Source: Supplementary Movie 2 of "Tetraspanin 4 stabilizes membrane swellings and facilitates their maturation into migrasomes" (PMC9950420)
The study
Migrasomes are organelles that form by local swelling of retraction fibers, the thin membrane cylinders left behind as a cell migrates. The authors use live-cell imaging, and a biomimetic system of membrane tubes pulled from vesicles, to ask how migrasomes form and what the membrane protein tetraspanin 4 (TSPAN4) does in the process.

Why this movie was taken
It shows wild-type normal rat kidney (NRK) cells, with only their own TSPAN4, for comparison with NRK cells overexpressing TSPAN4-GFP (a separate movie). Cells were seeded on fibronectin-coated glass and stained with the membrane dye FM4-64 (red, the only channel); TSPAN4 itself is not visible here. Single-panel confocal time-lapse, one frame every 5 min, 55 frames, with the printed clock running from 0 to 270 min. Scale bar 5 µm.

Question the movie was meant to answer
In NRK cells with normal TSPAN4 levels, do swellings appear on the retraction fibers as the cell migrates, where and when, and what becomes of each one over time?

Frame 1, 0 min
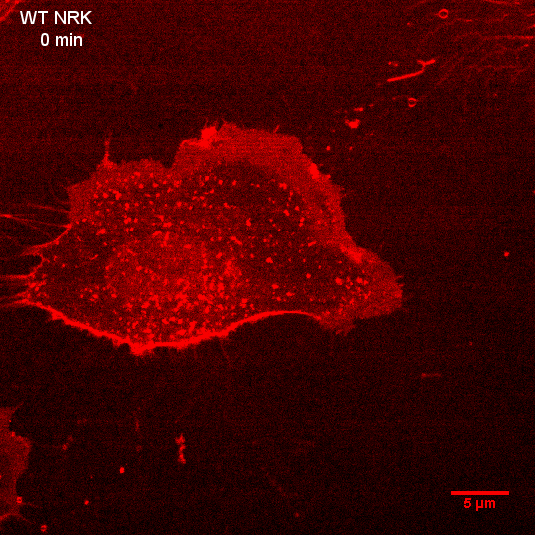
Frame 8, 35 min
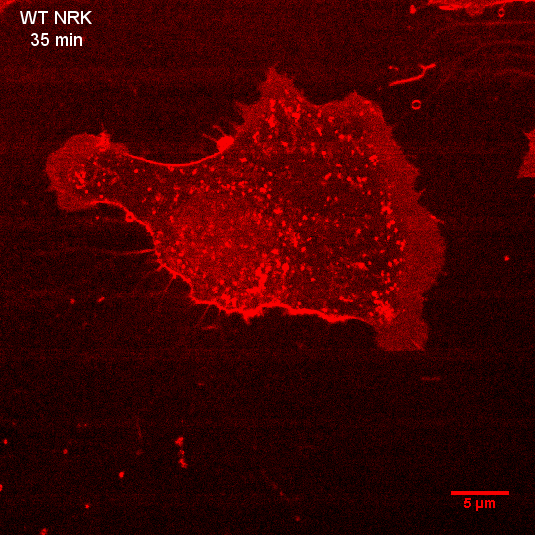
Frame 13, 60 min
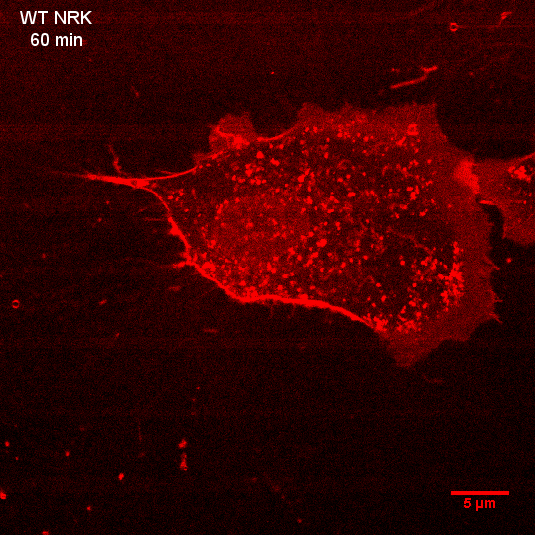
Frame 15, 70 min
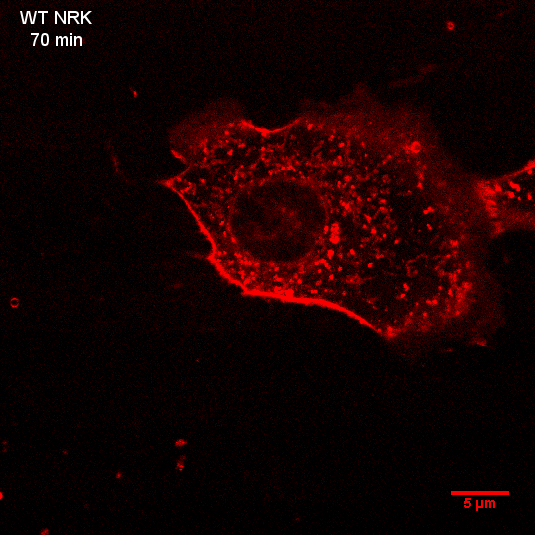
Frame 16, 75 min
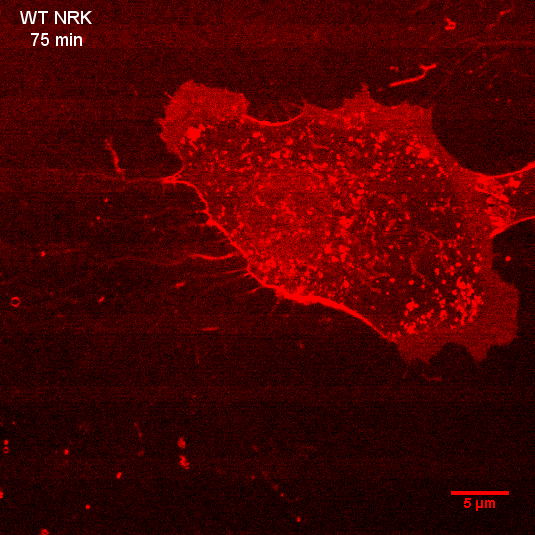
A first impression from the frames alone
All lasting rings arise at or near former tail or lobe ends, as if sites were marked before the fiber was drawn. Seen: the fifth ring lies where the upper tail tip stood until about 195 min. The upper pair lies on ground covered by the competing lobe and the tail it collapsed into at 30-60 min. The lower pair lies near the tapered, fibered rear of the first frames. The long fiber stretches between these places and the cell carry mostly spots. Known from other work: migrasome sites can be specified by pre-assembled adhesion- and lipid-enzyme-rich foci, and integrins concentrate at migrasomes. Inference: the last strong anchorage of a retracting tip may leave a patch competent to swell 30 min or more later. Outer fiber parts are also simply the oldest, so age could produce the same pattern.

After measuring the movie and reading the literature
Only some lasting rings mark old tail tips
Of five lasting membrane bubbles left behind one crawling cell, three sit within 0.7 micrometre of where a tail tip stood when the ground was uncovered, but spots that never became bubbles lie about as close to past tips, so advance marking of the sites is not shown.

What is not shown comes first. Marking of sites before the fiber is drawn needs an adhesion or enzyme marker, which this movie lacks, and a control matched for fiber branching, which was not run. The test that was run against age-matched spots did not support a special link to past tips.

As this kidney cell crawls, it leaves thin membrane fibers, and on them five dye-stained rings that last to the end. The first reader proposed that all five lie at or near former tail or lobe ends. Three of five do, within 0.7 µm of a tip when their ground was uncovered. The best is T: the tail tip stood there at 195 min, left a bright remnant at 205 min, then a spot where fibers meet, then a ring by 230 min. U1 lay under a lobe's flank or shaft, 1.65-2.0 µm from a tip, and L2 emerged from a concave stretch, 1.3-1.5 µm away. A further lasting ring lies on a neighbouring cell's ground and cannot be scored. The suggested delay of 30 min or more fails for T.

A retracting tip passes over much of its own fiber. Against 72 lasting spots that never became rings, matched for age, the rings were no closer to any past tip (P = 0.16-0.59 over nine settings). Counting only tips at the moment of uncovering, chosen afterwards, gave P = 0.04-0.23, from three retraction events. The first, stricter test gave L1 and U1 worse than typical for their age, in L1's case because its tip lies at the frame edge. In one TSPAN4-overexpressing cell, 25 rings picked by eye leaned modestly toward tips (percentile 0.28-0.40, chance 0.5); an automatic detector, which was poor, saw no lean there or in MGC803 cells.

Known biology could account for the pattern. Migrasomes grow at fiber tips and junctions over integrin foci, tension favours bulging at junctions, and early site marking by SMS2 foci has been published (review). Age adds to it: four of five rings lie on ground exposed within 65 min, and the source paper places mature migrasomes further from the cell.

Seen: three of five rings at former tips, one at a visible convergence of fibers. Untested: junction, adhesion or age as cause. What remains as new is one clear tip-to-ring sequence and an unproven bias.

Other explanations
1. Age and outer position alone. FOR: 4 of 5 rings on ground uncovered by 65 min; the source paper places large mature migrasomes further from the cell. AGAINST: T, with a spot about 5 min after uncovering; many puncta of like age never ring. About 0.2.
2. Tip-specific marking before the fiber is drawn (first reader). FOR: T; the modest movie 3 bias; SMS2 foci that form at the leading edge and predetermine sites (described in a review). AGAINST: 2 of 5 rings off tips; no excess over age-matched puncta for any past tip (P = 0.16-0.59); no dye focus resolved at U1 or U2 for the first 10-25 min; no adhesion or enzyme channel; focal-adhesion markers reported absent from migrasomes. About 0.1.
3. Geometry: a retracting tip sweeps its own fiber, so most fiber points were near a tip at some time. FOR: puncta medians 0.62-1.13 µm from a tip. AGAINST: T's close match and the movie 3 bias. About 0.1 as sole account; it can combine with the others.

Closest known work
Nearest: PMC5674152 (passages opened). Migrasomes grow on tips or intersections of retraction fibers; integrin puncta appear first and appear to specify the site; the migrasome tethers the fiber. Same: anchored sites before growth. Differs: no comparison with former tail outlines.
PMC10397319 (opened): integrin foci at ends or branch points define formation sites, with PI(4,5)P2 and Rab35 upstream.
PMC11473597 (review, opened): describes Liang et al. 2023, SMS2 foci at the leading edge that stay anchored and predetermine sites; the primary paper was not found by search and not read.
PMC11900186 (opened): tension-driven bulging preferentially at tubular junctions.
Left as new: only a single clear tail tip to remnant to ring sequence (T), and an unproven tip bias.

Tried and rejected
First segmentation leaked into background and was replaced; frames at 70 and 210-230 min were left out of tip tests for outline faults. The scale-bar check in a check failed (wrong crop); the bar was read from a check. The ring detector found 3 of 5 known rings (two had filled in) and false hits in movie 3, so its nulls carry little weight. Movie 3 hand-picking preceded the distance calculation but was not blinded; its rings share few retraction events; its ground control includes ground with no fibers; its puncta comparison (printed P 0.00 at all 6 settings) was not age-matched and is not relied on. Tests needed and not done: node-matched control, fiber-age control along single fibers, any marker of adhesion or SMS2 (no such channel exists).

